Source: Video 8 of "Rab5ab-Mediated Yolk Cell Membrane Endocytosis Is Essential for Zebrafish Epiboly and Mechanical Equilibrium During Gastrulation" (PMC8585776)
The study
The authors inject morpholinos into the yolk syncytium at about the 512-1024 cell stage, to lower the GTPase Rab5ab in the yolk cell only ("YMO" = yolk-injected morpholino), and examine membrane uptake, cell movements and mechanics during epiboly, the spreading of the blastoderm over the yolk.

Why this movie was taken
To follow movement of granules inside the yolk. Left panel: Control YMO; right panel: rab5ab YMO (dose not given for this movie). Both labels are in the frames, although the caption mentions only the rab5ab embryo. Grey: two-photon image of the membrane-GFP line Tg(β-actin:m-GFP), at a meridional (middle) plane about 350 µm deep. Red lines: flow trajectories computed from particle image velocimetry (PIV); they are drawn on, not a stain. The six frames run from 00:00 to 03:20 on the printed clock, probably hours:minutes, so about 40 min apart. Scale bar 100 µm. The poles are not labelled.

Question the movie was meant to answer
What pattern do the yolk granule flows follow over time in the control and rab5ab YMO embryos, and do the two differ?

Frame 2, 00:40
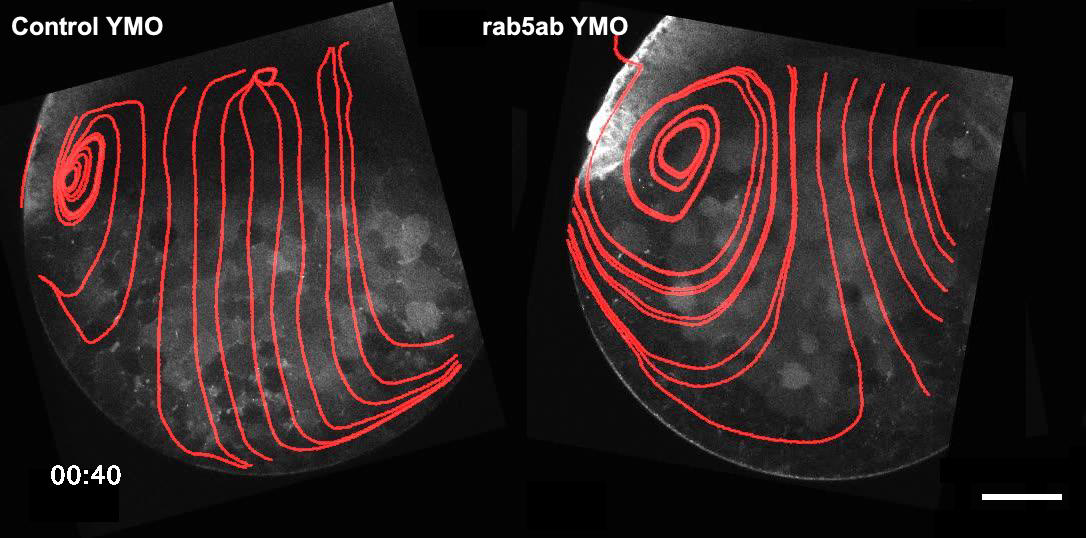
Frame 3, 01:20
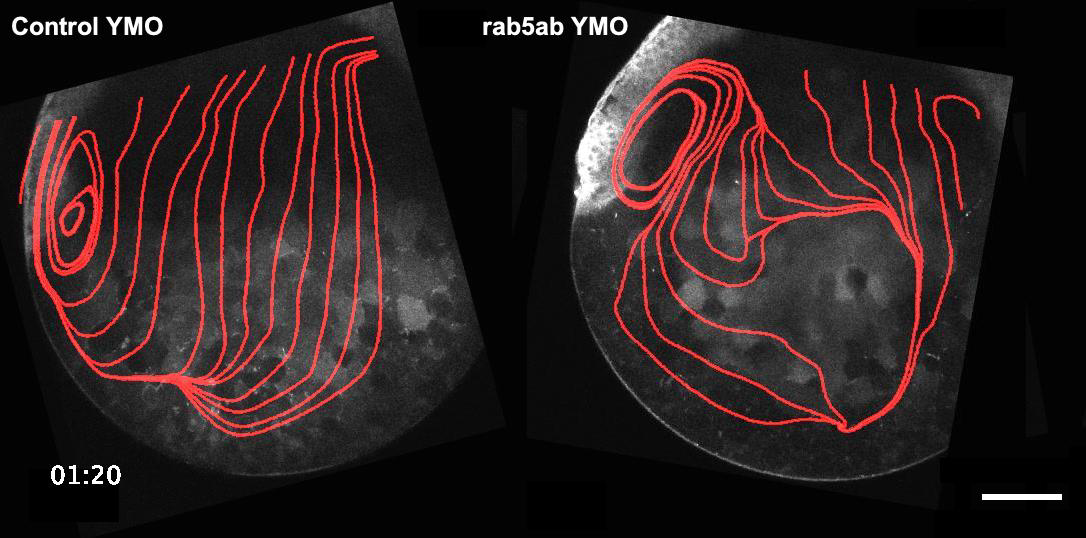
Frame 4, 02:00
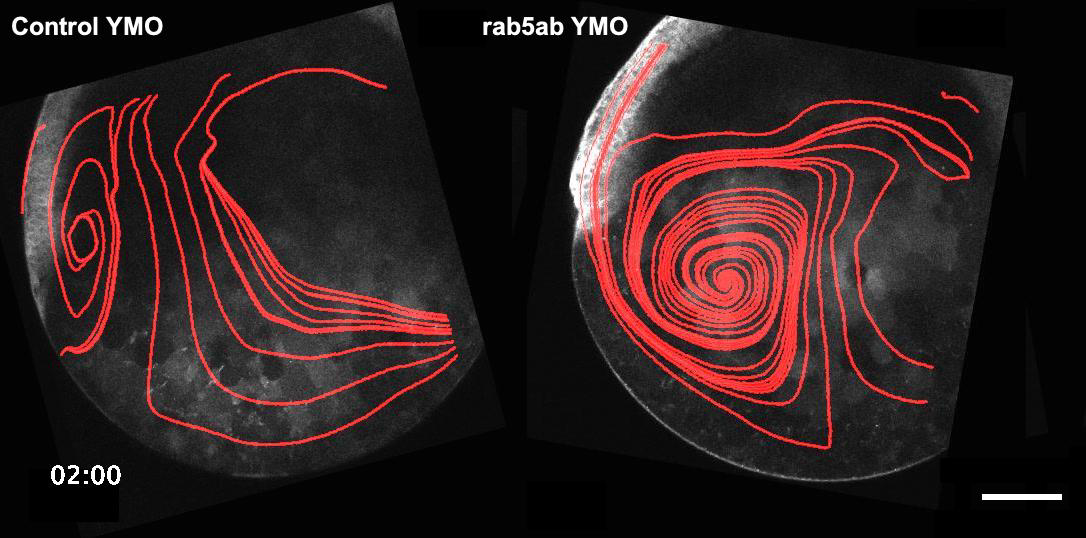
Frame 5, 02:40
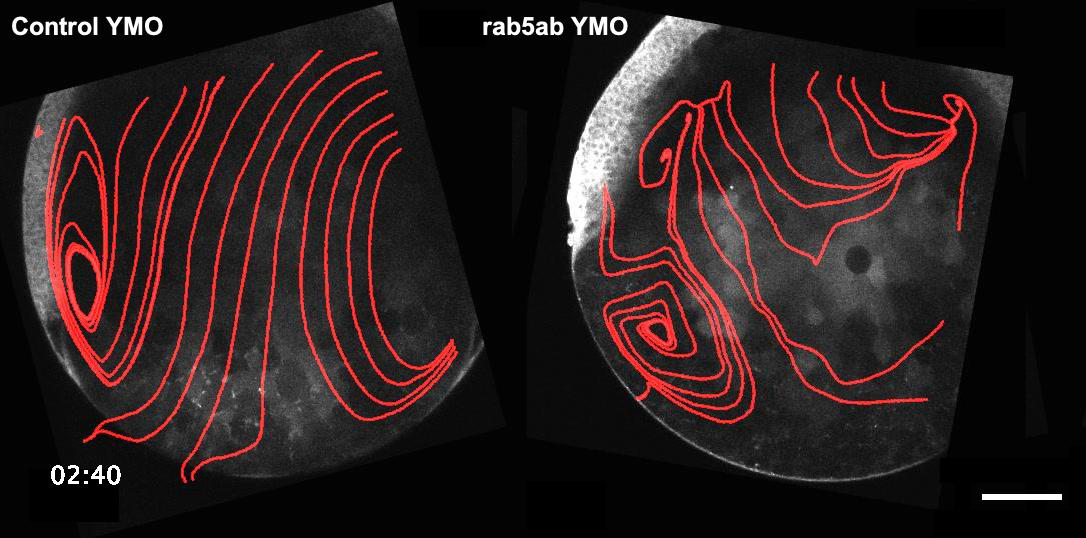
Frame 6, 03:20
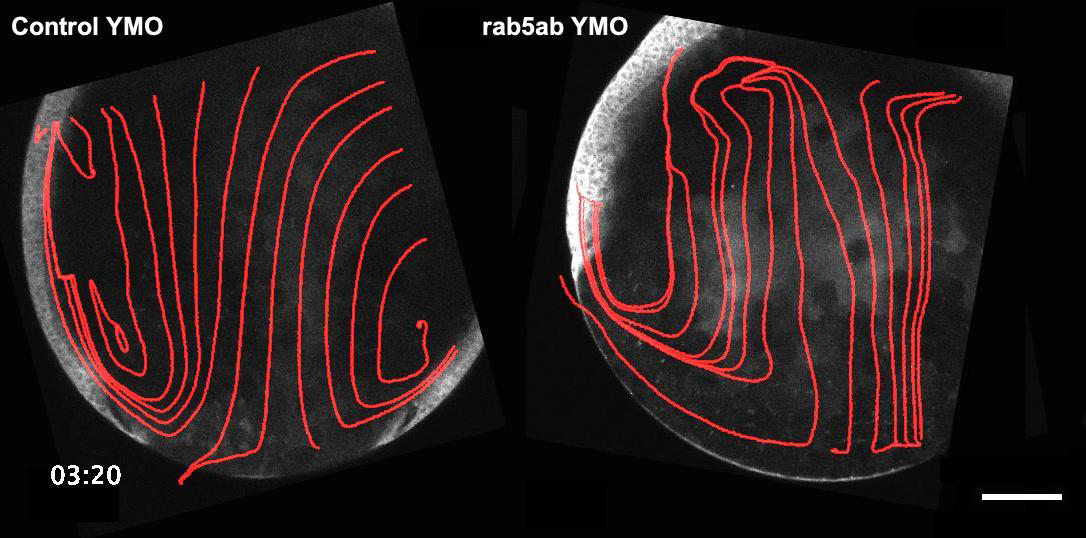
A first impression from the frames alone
Vortex jumps from beneath the blastoderm to beneath bare yolk cortex. At 01:20 the narrow loop lies beneath the rab5ab blastoderm; at 02:00 the main vortex is centred far more vegetally and at 02:40 a compact one sits under bare cortex ahead of the margin. The margin moved only about 20-30 µm per interval. The control vortex stays beside blastoderm. Two drives may compete: margin drag vegetally and animalward cortical flow reported in other work. Rotation sense is not drawn, and PIV error remains possible.

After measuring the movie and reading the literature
Slow yolk whirl changes place in Rab5ab-depleted embryo
In one fish embryo whose yolk lacks enough Rab5ab, the drawn whirl in the slowly moving yolk sits ahead of the advancing tissue edge in two of six snapshots, and a second such embryo shows whirls appearing, vanishing and changing place within about 10 minutes, so a two-engine "jump" is not shown.

As the blastoderm spreads over a zebrafish yolk, the yolk interior normally circulates: down along the advancing edge, up through the middle. The first reader noticed that in the Rab5ab-depleted embryo the drawn whirl lies beside the blastoderm at 01:20 but ahead of its margin at 02:00 and 02:40, and suggested two competing cortical drives. What drives the yolk in this embryo cannot be tested here: raw vectors and cortical labels are missing, and embryo sway was not measured.

The drawing is as described in 2 of 6 frames. The margin lies at 88, 94 and 98 degrees and the main whirl at 69, 120 and 123 degrees. But the 02:00 spiral is 182 µm deep, at 02:40 an open hook still lies beside the blastoderm, and at 03:20 no closed loop is drawn.

The red lines carry no speed. Granules matched between snapshots travel about 0.2 µm/min in the rab5ab yolk from 01:20 on, against 0.31-0.44 in control; those under the 02:00 spiral could not be matched.

Video 9, on a 5 min clock, is the best comparison. In its one medium-dose embryo, among nine listed frames from 31 to 47, a flank whirl is beside blastoderm in three, level with the margin in one, ahead in two and absent in three; it is found beside in frame 37 and ahead in frame 39, 10 min later. So whirls ahead of the margin recur, but need not last between 40 min snapshots.

Several results limit this reading. Video 10 shows no clear whirl ahead of the margin in six intervals, and in two the whirl beside the blastoderm survived added drift in all directions. Flow orientation changes more per 5 min in rab5ab (20.5 against 12.3 degrees), but almost equally at 40 min (25.1 against 23.1), one embryo each, and arrow decoding may add noise. Control whirls also shift and split, though none was clearly ahead of the margin by eye in 12 frames.

The two-drive idea is weakened because animalward cortical myosin flow is what fails in these morphants, though in other embryos.

The paper already calls the vortices slow, uncoordinated, reduced and asymmetric, without tracking their position against the margin. I conclude that the displaced loops most likely illustrate that reported disorder. Whether yolk mechanics, embryo sway or PIV error moves them is untested.

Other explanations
1. Two competing cortical drives (about 7%). Test needed: cortical actomyosin imaged with yolk flow, and ablation; cannot be run. For: retrograde cortical flow exists in wild type. Against: it is the flow that fails in rab5ab YMOs (text; Fig. 3C; Video 6, 1 control and 1 morphant, 3 frames viewed, oblique or lateral in the morphant). None of these is the Movie 8 embryo.

2. Real vegetalward migration of one vortex (about 8%). For: 01:20 to 02:40 positions. Against: the 02:40 hook beside blastoderm, no closed loop at 03:20.

3. Real wandering circulation of the yolk caused by loss of endocytosis (about 12%). For: coherent vortices in Video 9. Against: control also shifts; nearly equal orientation change at 40 min; Video 10 shows none clearly ahead.

4. Pure PIV or streamline artefact with no altered flow (about 8%). For: speeds below 1 µm/min. Against: granules slower than control in Movie 8, vortices coherent over many arrows in Video 9.

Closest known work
Nearest opened: PMC8585776 (source): same experiment; reports slow, uncoordinated, asymmetric vortices. What is left as new is only the position of the centre against the margin, in 2 of 6 frames of Movie 8 and 2 of 9 listed frames of Video 9.

PMC12912265 (Camsap2a, 2026; opened by passages): misoriented, slower cortical actin flow, likened to rab5ab morphants; terms for inner yolk vortices gave no match.

Hernandez-Vega 2017 (normal toroidal vortices) and Behrndt 2012 (retrograde flow): known only as cited in the source; not found in the searches, not opened.

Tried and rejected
My first draft said the Video 9 vortex crossed the margin both ways in 10 min; the listed frames show beside to ahead, then level, then ahead, so this was withdrawn. It also said a small drift "often" removes the Video 10 vortex; narrowed because the x<120 filter biases the test.

Small-window matching mostly failed, including in control; larger windows gave the expected upward axial flow in control. The first circle fit was poor (residual 6-8 px) and was replaced. Signed decoding failed in the dense control arrows of Video 9, so control was compared by unsigned orientation only. The Video 9 control is frozen from about frame 63. The automatic margin in Video 9 is unreliable after about frame 60; the pooled count in a check (ccw in 38 of 100 frames; ahead 18, beside 24) is therefore not relied on. Only odd frames were listed.

